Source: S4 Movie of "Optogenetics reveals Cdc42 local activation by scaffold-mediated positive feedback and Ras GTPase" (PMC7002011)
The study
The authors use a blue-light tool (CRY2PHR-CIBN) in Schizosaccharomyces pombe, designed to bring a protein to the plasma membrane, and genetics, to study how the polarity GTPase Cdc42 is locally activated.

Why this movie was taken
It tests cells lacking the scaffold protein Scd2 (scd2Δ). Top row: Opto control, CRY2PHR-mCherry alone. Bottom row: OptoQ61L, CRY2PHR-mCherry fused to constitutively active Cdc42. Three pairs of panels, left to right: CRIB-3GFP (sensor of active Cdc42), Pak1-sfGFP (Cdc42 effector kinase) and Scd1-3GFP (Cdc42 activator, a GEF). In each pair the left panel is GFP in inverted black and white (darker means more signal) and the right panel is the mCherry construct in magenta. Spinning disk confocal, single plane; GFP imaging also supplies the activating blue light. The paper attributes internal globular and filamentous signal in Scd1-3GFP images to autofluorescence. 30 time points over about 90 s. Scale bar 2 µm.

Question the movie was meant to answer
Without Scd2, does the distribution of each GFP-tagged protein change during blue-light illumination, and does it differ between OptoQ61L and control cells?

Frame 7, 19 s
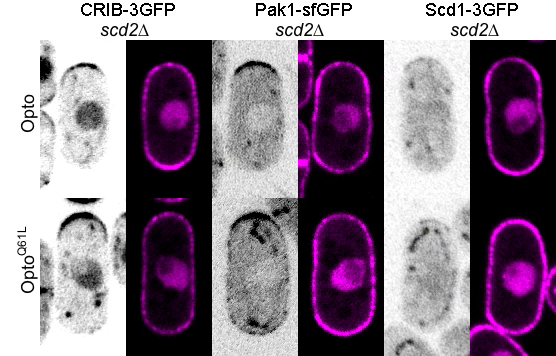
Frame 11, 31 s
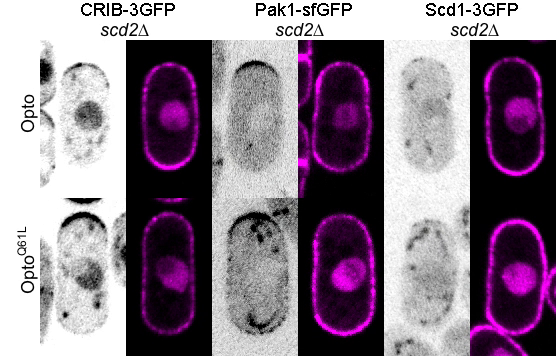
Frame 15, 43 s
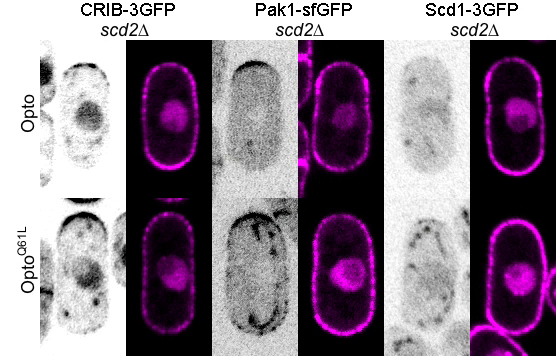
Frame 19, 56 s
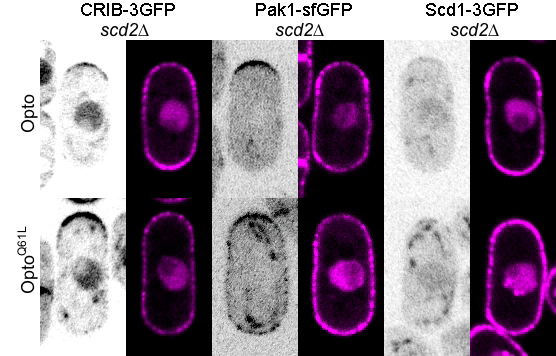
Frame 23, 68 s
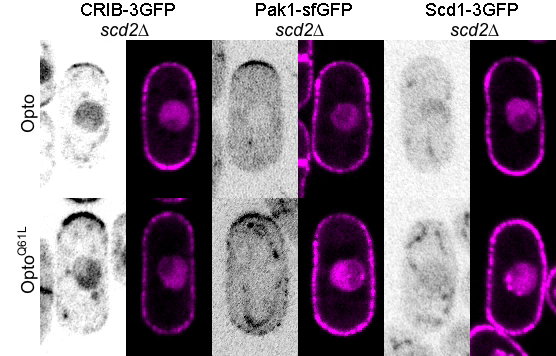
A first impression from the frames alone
Endogenous Cdc42-GTP zone repeatedly collapses and reforms within seconds when Scd2 is missing. Seen: the dense cap narrows by 16-19 s and breaks into a weak arc by 25-31 s. It regathers by 37-43 s, is almost absent at 59 s, returns at 65 s, is compact at 81 s and nearly gone at 90 s, while nuclear CRIB stays fairly steady. Known: Cdc42 zones fluctuate in wild-type fission yeast, over longer times than the swings here. Inference: without scaffold-mediated feedback, the zone may be only marginally stable, working as an excitable on/off patch sustained by Gef1 or residual Scd1. The blue light itself could also perturb it.

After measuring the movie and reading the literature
Flickering polarity cap: scaffold role unproven
In one yeast cell lacking the scaffold Scd2, the cap of active Cdc42 at the tip dims, brightens and shifts every few seconds, but one weak cap in a cell that has Scd2 flickers by the same relative amount, so these movies cannot show that losing the scaffold causes it.

Fission yeast grow from tips marked by a cap of active Cdc42, read here with the CRIB sensor. The first reader saw the cap of one scd2Δ control cell collapse and reform within seconds and proposed that, without scaffold feedback, the zone is only marginally stable. The test this needs, brightness-matched unclipped main caps with and without Scd2 in many cells, cannot be run on these movies.

The flicker is real in this one cell. Cap signal above cytoplasm peaks near 160 grey levels, drops to 108 at 22 s, regains 144-152 by 37-50 s, dips to 82 at 59 s, returns to 136 at 65 s and ends at 59. Its detrended SD is 0.15, against 0.02 for the nucleus and 0.06 for the mCherry rim at the same tip, and it does not covary with them or with neighbours. Subtle z-movement is not excluded.

"Collapse" is too strong. An arc remains in all 16 enlarged frames while dense segments shift along it, and the two cap halves correlate at only 0.39. The panel bleaches into a white-clipped floor, exaggerating late dips.

Is it due to missing Scd2? Raw SD exceeds 0.10 in 1 of 3 scd2Δ CRIB caps and in 1 of 3 scd2+ CRIB caps. The matching scd2+ case is an unsaturated second pole in S3 Movie: SD 0.145 (0.092-0.180) against 0.151 (0.108-0.168), with dense segments leaving and returning. The other four caps are 28-66% saturated, which hides change. Evidence the other way: the scd2+ OptoQ61L cap, only 17-28% saturated, has SD near 0.06, clearly below 0.15; and the scd2Δ cap has less frame-to-frame memory (lag-1 0.20 against 0.51). Low memory appears in 2 of 3 scd2Δ and 0 of 3 scd2+ CRIB caps, but the third scd2Δ cap reads 0.64, and scd2+ Scd1 caps are also low.

The paper shows this cell only as a maximum projection and plots side, not tip, CRIB traces. It reports reduced tip CRIB in scd2Δ and short-lived zones in scd2Δ ras1Δ over minutes. Fig 3 was read only through its legend. Minute-scale tip fluctuation is established, including in eng2Δ cells with less tip Scd2. New is only the 3-second view of one scd2Δ cap.

I judge ordinary remodelling of a weak cap most likely (about 60%, inference), a real scaffold effect possible (about 25%). On/off excitability and maintenance by Gef1 are untested.

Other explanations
1. Loss of Scd2 makes the main zone less stable or gives it shorter memory (about 25%). For: points a-d above; lag-1 is low in 2 of 3 scd2Δ CRIB caps (0.20, 0.15) and 0.49-0.61 in 3 of 3 scd2+ CRIB caps; lower tip CRIB in scd2Δ (Fig 1D); short-lived zones in scd2Δ ras1Δ (Fig 1G). Against: equal amplitude in 1 scd2+ pole; third scd2Δ CRIB cap has lag-1 0.64 and SD 0.048; scd2Δ Pak1 cap SD 0.034 (45% saturated); scd2+ Scd1 caps also have low lag-1 (0.07, -0.02). The lag-1 contrast is confounded by clipping and by cell.
2. Focus or z-jitter, illumination jitter, noise as main cause (about 8%). Against: nucleus, mCherry rim and neighbours do not covary. For: single plane; a uniform mCherry rim would not report out-of-plane movement of a narrow cap.
3. Bleaching and white clipping: contributes to the fall and to depth of late dips, cannot alone make the recoveries.
4. Blue-light or stress response (about 5%). For: CRIB leaves tips under Sty1 signalling (PMC5106388). Against: partial recovery in seconds, Pak1 cap in the matching Opto cell barely declines, 225 to 210. No no-light control exists.

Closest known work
Nearest: PMC7002011 (source, opened): short-lived CRIB zones with Gef1 in scd2Δ ras1Δ; same theme, differs in genotype and minutes scale. 
PMC8429772 (opened): eng2Δ has less tip Scd2 and Scd1, altered CRIB oscillation, and monopolar cells that fluctuate at both tips; differs in slower sampling and a weakened rather than absent scaffold. 
PMC7464287 (opened): model and summary of Cdc42 fluctuations and oscillations, periods 4-6 min, scaffold present. 
PMC11259211 (opened): Cdc42 and Pak1 tip oscillations and reduced fluctuation on loss of endocytosis; scaffold present, 30 s sampling for one Pak1 video. 
PMC6080602 (opened): transient mobile Bgs4 patches in scd1-deficient cells when landmarks or microtubules are lost; hours, other marker. 
PMC5106388 (opened): CRIB dispersal under stress. 
PMC7565336 (opened): same optogenetic system; matched passages do not treat tip fluctuation. 
PMC6070293 (abstract only): exploratory patch in mating. Das et al. 2012 seen only through citations. 
Left as new: only the 3-second description of a scd2Δ tip cap, in 1 cell.

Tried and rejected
First unrolling fits and the S3 rows of a check used misplaced boxes; discarded and replaced by masks in checks. Cap area over threshold could not be used for the scd2Δ cap. Rejected as main cause: pixel noise, lateral drift, duplicate frames, global intensity change, covariation with nucleus, cytoplasm, neighbours or mCherry rim. Direct comparison with the scd2+ main cap rejected (66% clipped). No period found in 29 points. My earlier statement that liveliness follows brightness more than genotype was withdrawn: it was not tested, and the moderately saturated scd2+ OptoQ61L cap (SD 0.064) goes against it.

